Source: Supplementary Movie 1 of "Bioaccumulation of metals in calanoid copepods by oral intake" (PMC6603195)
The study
The authors put live copepods of two species, Pseudodiaptomus annandalei and Eurytemora affinis, in dyed water and watch them under the microscope. Separately, they measure metals in copepods exposed through water or through food.

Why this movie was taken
It is the dye test on P. annandalei. The animal shown is a female, unfed for more than 24 h. A blue food dye (FD&C Blue 1 with FD&C Red 40) was added to the water; blue or blue-green colour marks the dye. Copepods were left about five minutes in dye, rinsed and moved to clear water. The surrounding water was reduced to keep the animal in view. Live video, Olympus BX51 or SZX10 microscopes; one view at a time, edited from clips with printed labels, from "before staining" to "1 hour of copepod in clear water after staining". Magnification differs between clips; the last frame has a 100 µm scale bar. Frame interval not stated.

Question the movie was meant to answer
Does dye from the water appear in or on the animal, where, and does its distribution change over time?

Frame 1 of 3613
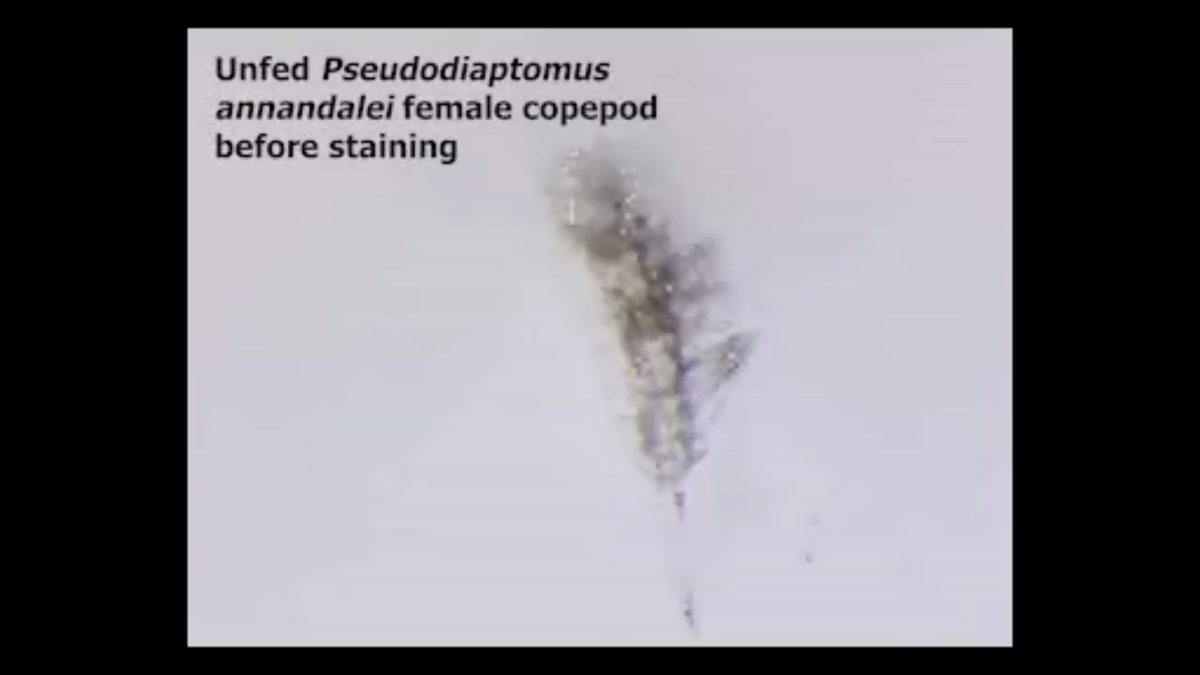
This is a live adult female *Pseudodiaptomus annandalei*, a small calanoid copepod whose thin, translucent chitinous cuticle lets internal organs be seen in transmitted light. In calanoids, mouthparts under the head draw in water and gather particles, and swallowed material passes through an oesophagus into a tubular midgut, then a muscular hindgut that opens at the anus near the tail end. Water can therefore meet the animal at its outer cuticle, at its fine limbs and setae, or across the gut lining if it drinks through the mouth or takes water in at the anus.

The dye test asks which of these surfaces waterborne solutes reach. Starving the animal for over 24 h should clear most food from the gut, so dye inside it would point to water uptake rather than feeding. Dye need not behave like a metal ion, however; it traces where water goes, not metal absorption.

At this baseline the female carries no recognisable dye: her trunk shows only uneven natural density, and limbs fan out from one side with no distinct stained tract within. The darker trunk patches probably reflect overlapping tissue, limbs or pigment. Blur prevents tracing the gut or confirming that it is empty, and faint edge fringes are optical, not dye.

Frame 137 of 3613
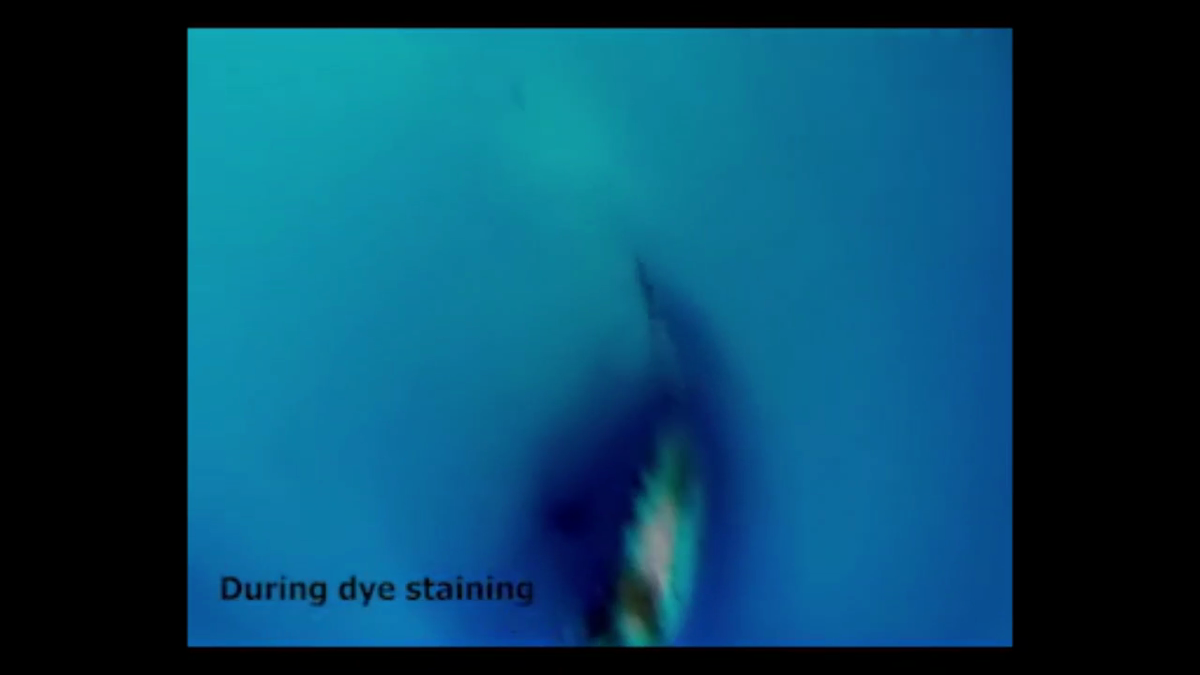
Dye now reaches the female and engulfs her, so waterborne solute lies against her cuticle and limbs and could enter any open gut end. The dyed water sweeps in over her head first, where the mouthparts lie, and then covers her whole body. She holds her posture as it arrives, with no visible escape. Once she is bathed, her trunk stays paler than the deeply dyed water around it, probably because her body displaces dye solution and lets more light through. That argues against rapid dye filling of the whole body, but it does not exclude dye in the gut or on the surface, since dye above or below her would tint any view through her. The dark surround is probably deeper liquid held around her by surface tension in the reduced water, rather than dye binding to her.

Before dyeing, she came into sharper focus, which strengthens the baseline: her single dark eye marks the head, and brown patches lay in the front and rear trunk, with no recognisable dye. These patches could be gut residue, reproductive tissue or pigment, so an empty gut remains unproven. Uptake must be judged after rinsing.

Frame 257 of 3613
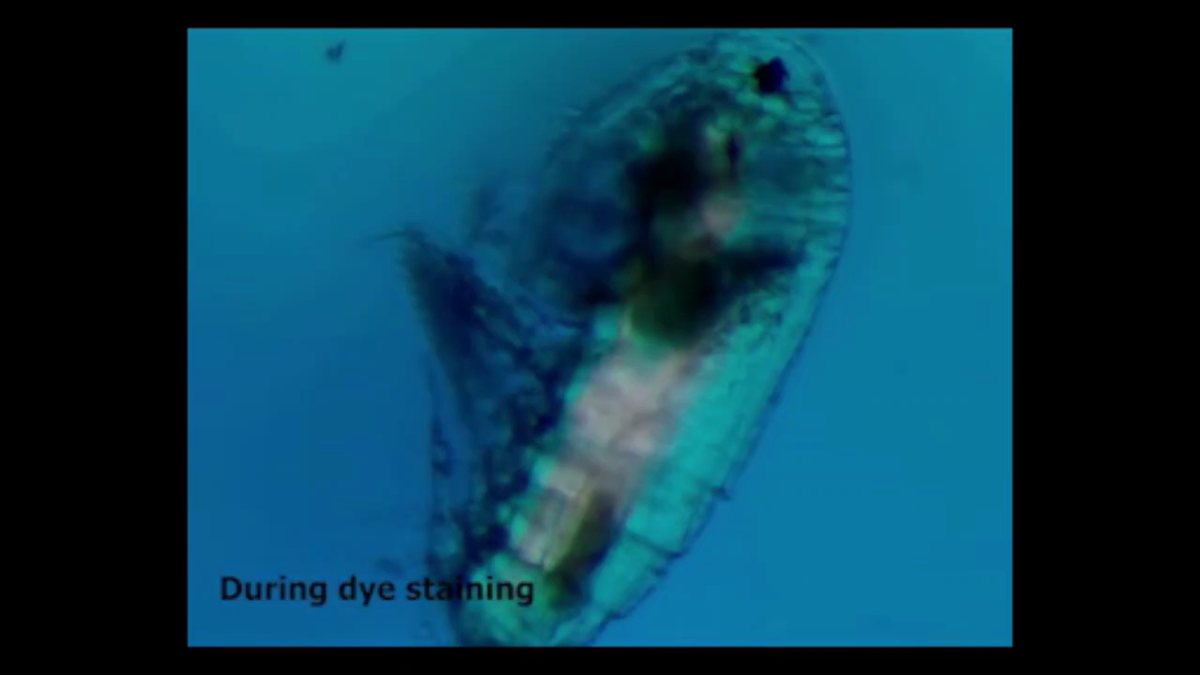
The female is still immersed in dye, and a closer side view now separates her tissues. Her eye lies at the front of the head, the mouthparts and bundled swimming legs hang along the belly, and the smooth back lies opposite. The dye has not evenly coloured her interior: a pinkish-grey core stays almost free of blue, while the clearer tissue along her back looks blue-green. That core is probably dense, light-scattering tissue such as ovary or gut wall, whereas the translucent back may simply transmit light tinted by dyed water above or below.

The dark patches in the front and rear trunk lie about where they did before dyeing, but the front one, brown at baseline, now has a greenish cast and a green rear border, while the rear one still looks olive-brown. Dye in the front gut could do this, and so could tinted light passing through old residue, so uptake is possible here but not shown. Darker blue among her limbs could be dyed water held between setae, overlapping limbs, or dye bound to cuticle; rinsing should help separate these. Her limbs hold their posture and no dye front advances through the trunk; the overall lightening affects water and animal together, so it is exposure rather than dye loss.

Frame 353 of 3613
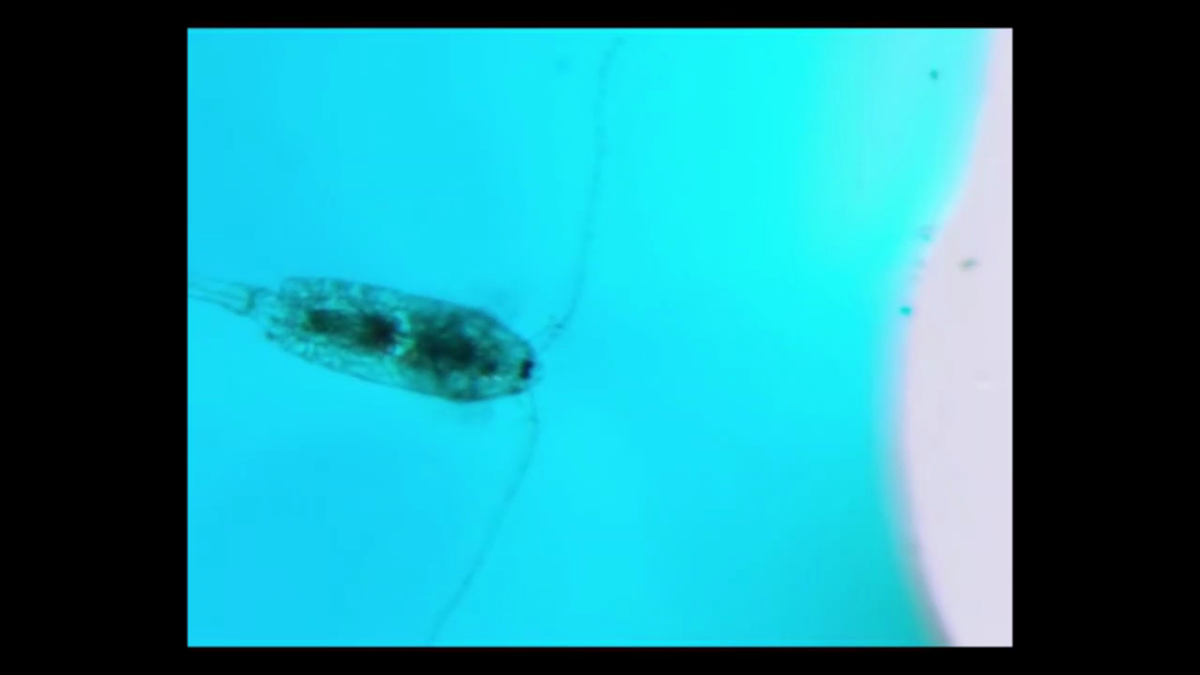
The female's cuticle still keeps dye out of most of her trunk, but a discrete blue-green lobe inside the front half makes her gut the leading candidate for dye entry. Across several side views this lobe is strongly tinted while the tissue beside it is nearly colourless and the rear patch is still brown, so light passing through dyed water cannot explain it. In the earlier views the stretch between the lobe and the eye is hardly darker than the water. In a later view, after a cut, a clearly dyed arc curves forward from the lobe to just behind the eye. That shape fits dye-laden water filling the anterior midgut behind the mouth, although her tilt and thinner surrounding water also change between clips, and swallowing itself is not seen.

She then appears from above, her long antennules, which in calanoids sense water motion and chemicals, spread on either side of her head. Two dark masses lie along her midline, separated by a paler gap, consistent with gut but also with ovary. This clip carries no label, yet she is still in dyed water, so rinsing remains the decisive test.

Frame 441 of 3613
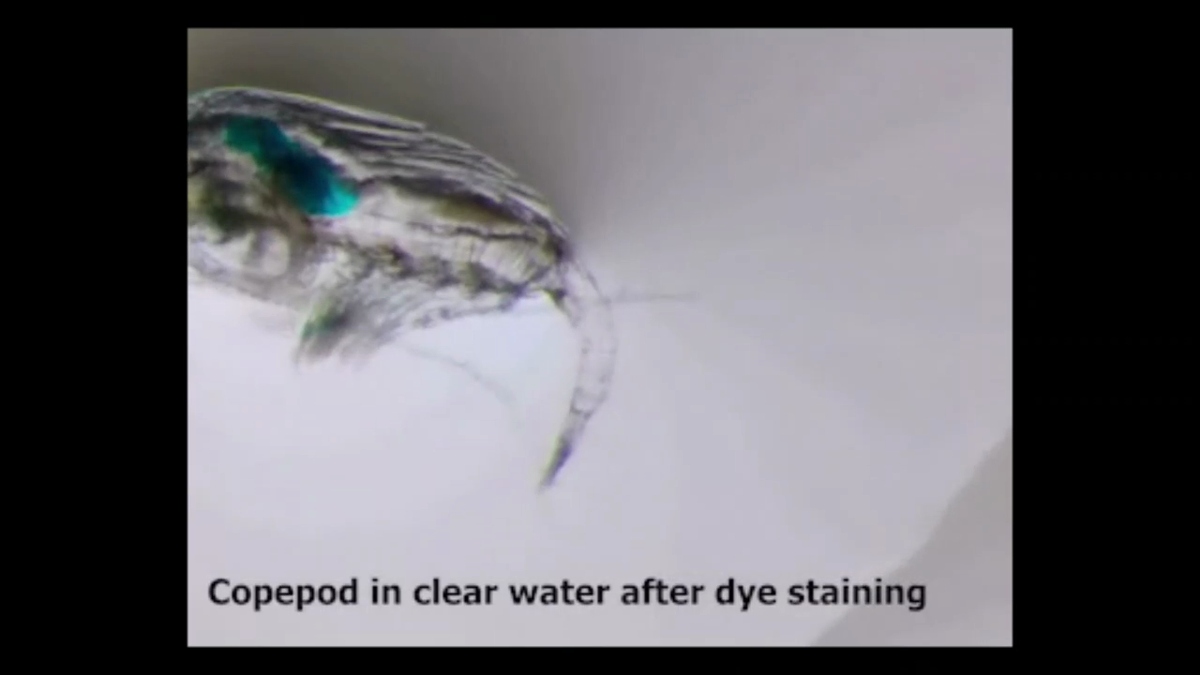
Rinsing gives the decisive contrast: the dye is held inside a sharply bounded compartment in the front half of her trunk, almost certainly the anterior midgut. Side view places it behind the eye and above the mouthparts, where swallowed water would arrive. Her cuticle and the striated muscle bands along her back are essentially colourless, as expected if dye neither crossed the cuticle nor leaked detectably through the gut wall. This supports the gut reading of the front patch, and shows that the tint over her back came from surrounding water.

The rear trunk mass stays brownish, so it is probably ovary or old gut residue. Her narrow tail region, which carries the hindgut, has no evident dye. As she was unfed, this favours drinking by mouth, although earlier anal intake moved forward is not excluded. A limb tuft is faintly greenish, perhaps residual dye or optical fringing.

Her tail bends downward, but the dye's altered outline mainly reflects closer magnification and tilt, so peristalsis is unproven.

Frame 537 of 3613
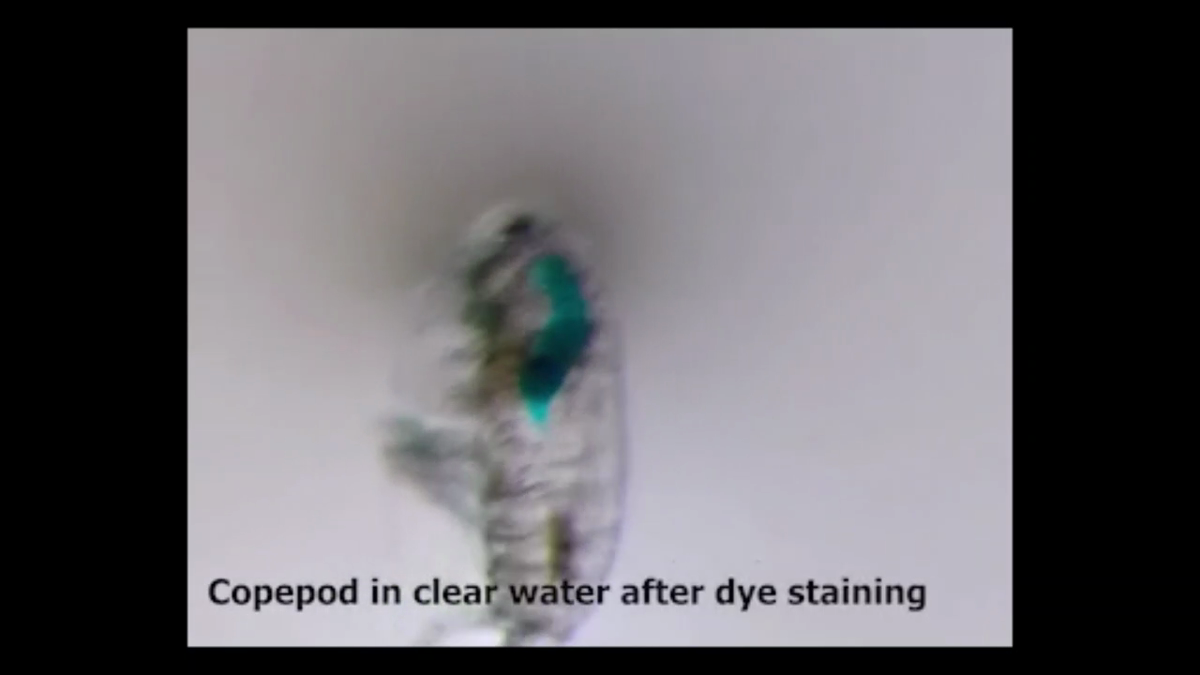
The female's anterior midgut is now moving its contents: while her trunk hardly shifts, the rear end of the dyed compartment goes from blunt to rounded to a tapered point. A stationary body makes tilt a poor explanation, so muscle around the gut is probably squeezing dyed fluid, and this revises my earlier view that peristalsis was unproven. The dye gains no clear ground backward, so this looks like churning or a local squeeze rather than emptying.

She then turns or is moved, and the whole compartment comes into view as a curved tube from just behind the eye to mid-trunk. Its darkest part lies just ahead of the pale tip, probably where the lumen is thickest or the dye most concentrated.

Behind an undyed gap, a narrow brown rod looks more like old gut residue than ovary. That gap further favours entry by mouth. Her limb tuft stays faintly blue-green in this new orientation, making dye retained among setae more likely than fringing. The final softening is defocus, not leakage.

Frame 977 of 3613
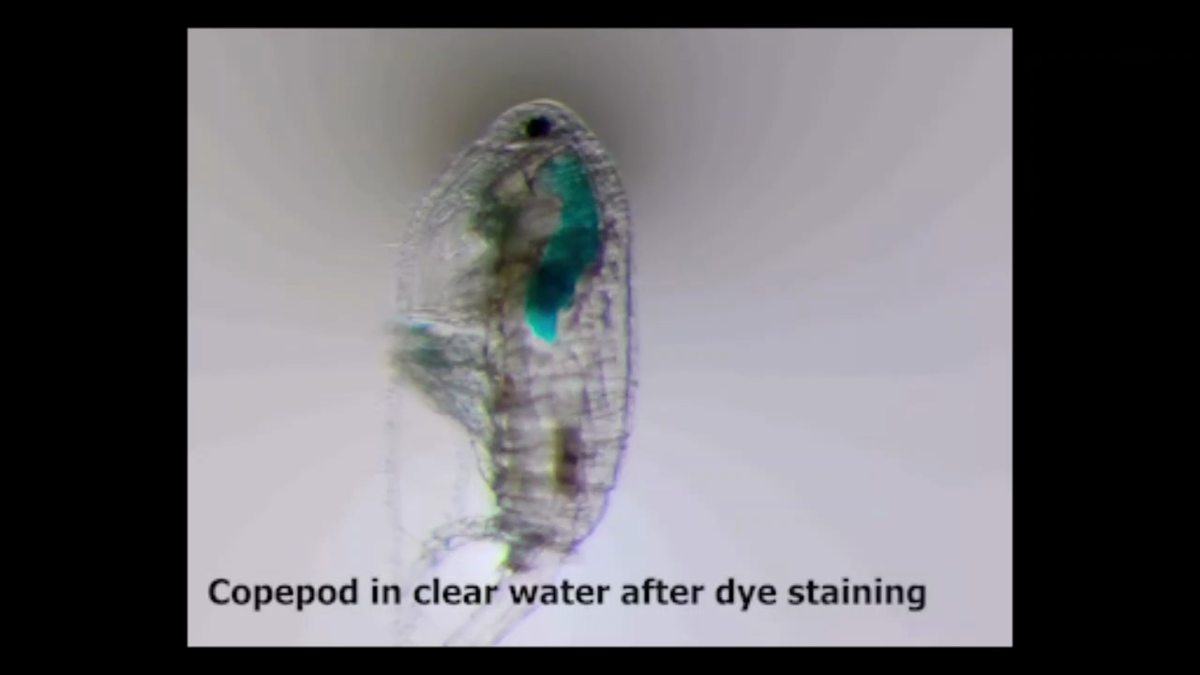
The female's midgut keeps kneading its dyed contents without passing them on. Her trunk, eye and rear brown rod stay almost fixed, yet the dyed tube's rear end alternates between a thin point and a broader, blunter lobe. The front of the tube works too: several times the section behind her eye pales abruptly behind a sharp step, and then refills more slowly as the step moves back toward the eye. At least twice the rear lobe broadens as the front pales and thins when the front is full, as if fluid shuttles between the two ends. Gut muscle probably squeezes one section and then relaxes. The tip barely advances and the undyed gap behind it persists, which supports mixing rather than emptying. Where the dye narrows may be a contracted gut wall rather than the anatomical end of the midgut.

With her back now in sharp focus, the tissue beside the tube remains colourless, so there is no visible leakage through the gut wall, although traces too faint to see could cross. A blue spot at the outer edge of her limb tuft strengthens the case for dye held among setae. Green at the mouthpart bases could be retained dye or pigment.

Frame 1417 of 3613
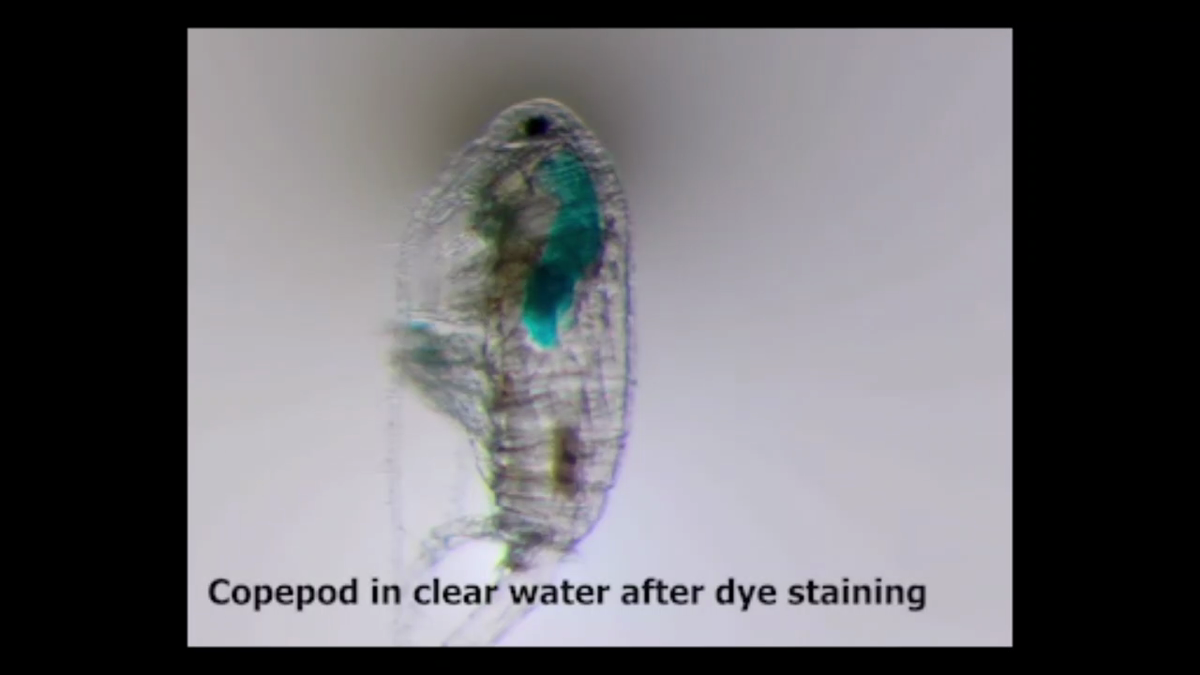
The female's midgut goes on kneading the same dyed fluid, with little net transport, and the whole dyed section takes part. Behind her eye the tube pales suddenly behind a sharp step and then evens out again, about nine times in this stretch. Such repeats make a recurring contraction of the front midgut, pushing dye back and letting it return, much more likely than a chance tilt. Sips of clear water diluting the front could add to the paling, but no swallowing is visible. The rear end also narrows and broadens while her eye, trunk outline and brown rod stay in place.

Repeated squeezing at both ends fits muscular mixing. In the small copepod Oithona, constrictions seen along the midgut were proposed to help shape and move faecal pellets (PMC5957050). Here nothing moves on: the undyed gap persists and the rod does not shift. Tissue beside the tube stays colourless and dye still clings to the limb tuft, so clear water has so far produced no obvious clearance or leakage.

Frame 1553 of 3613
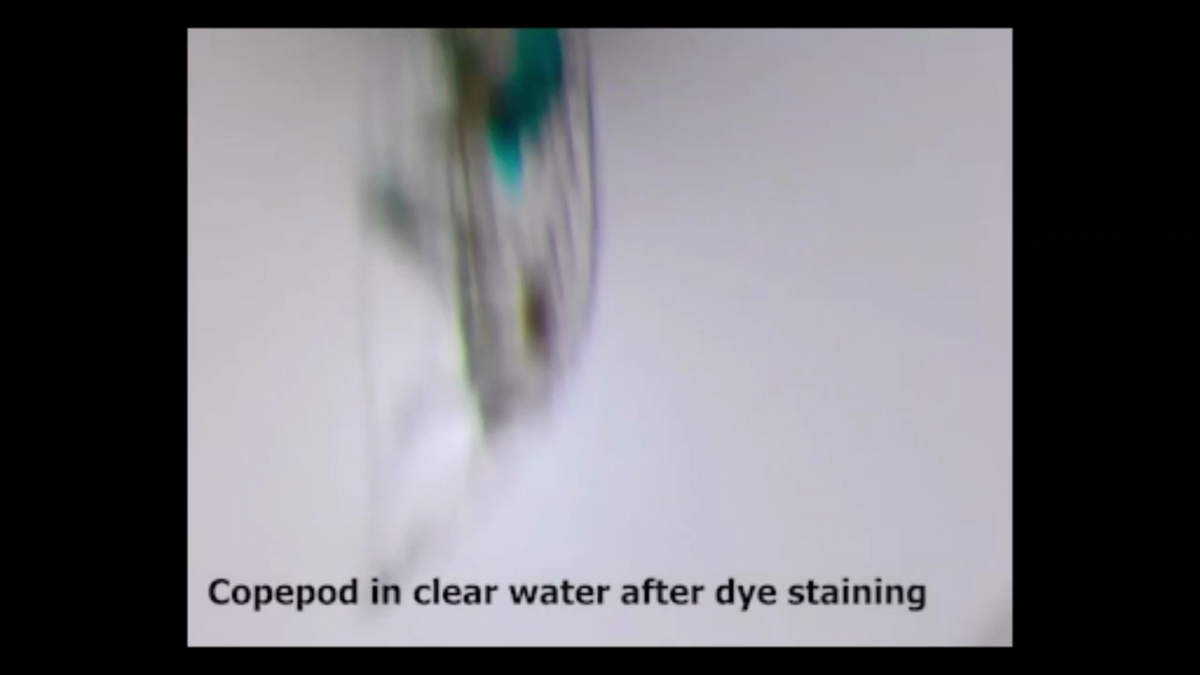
The female's midgut keeps squeezing and refilling while she holds still. With her eye and trunk fixed, the blunt rear lobe of dyed fluid draws out to a narrow point with a shoulder on its back-facing side, then fills out again slightly. This fits gut-wall muscle pinching one stretch and pushing fluid into its neighbour, and adds another cycle to the mixing seen earlier.

She then passes out of view and returns, but this is probably the stage being moved rather than an escape jump: her posture is unchanged and her tail tip lies at much the same distance from the water's edge both times it is visible. The long dye tip on her return is smeared by that motion, so it is not evidence of a new contraction.

The undyed gap ahead of the brown rod remains about as long as before, so the displacement has not visibly driven dye backward, and the limb tuft still carries a blue-green tint.

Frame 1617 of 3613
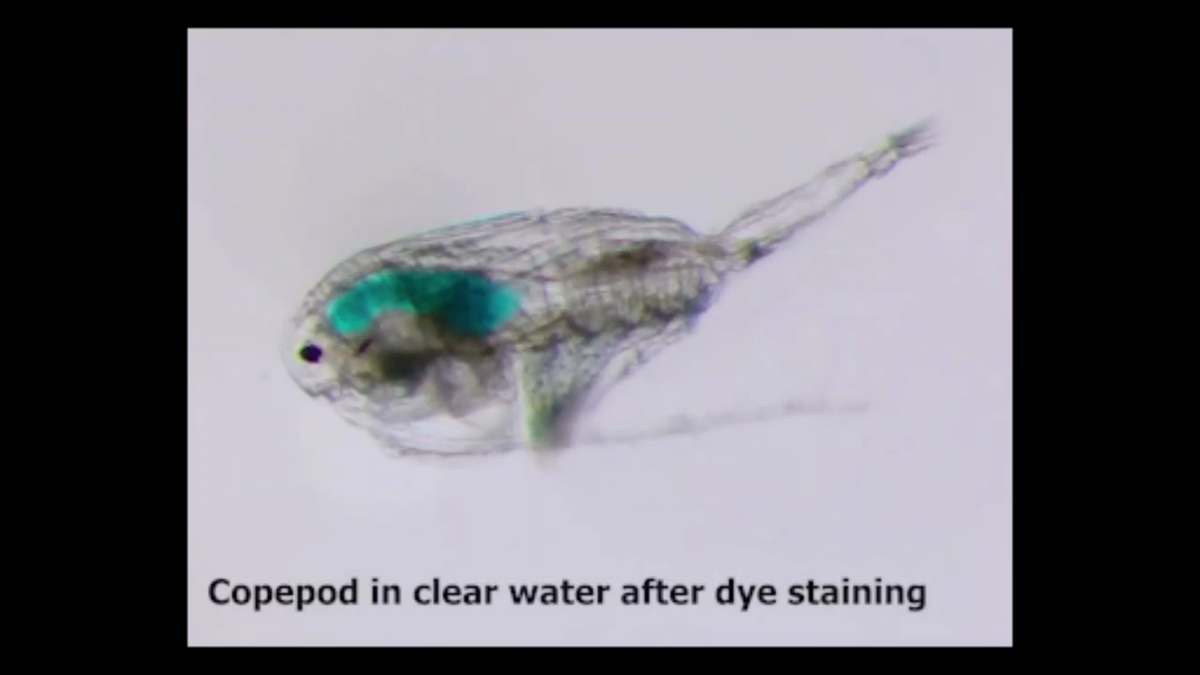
The female's midgut holds its dyed fluid in the same front section after repeated repositioning. A full side view now shows the dye as an arched tube from behind the eye to mid-trunk, about two fifths of trunk length, much as it was just before. Its rear end is blunt and squared in the steadier earlier views, then rounded in this one. That fits continued squeezing, but her changed orientation, probably across a cut, prevents me from counting another cycle.

The brown rod lies behind the dye along roughly the same curve, which strengthens the reading of old residue farther along one gut. Her tail, carrying the hindgut, is clearly visible and colourless, so no dye has detectably reached it and anal intake looks less likely.

Her tail has swung from bent toward the belly to raised toward the back, probably by trunk muscle, although handling could contribute. The limb tuft stays faintly green.

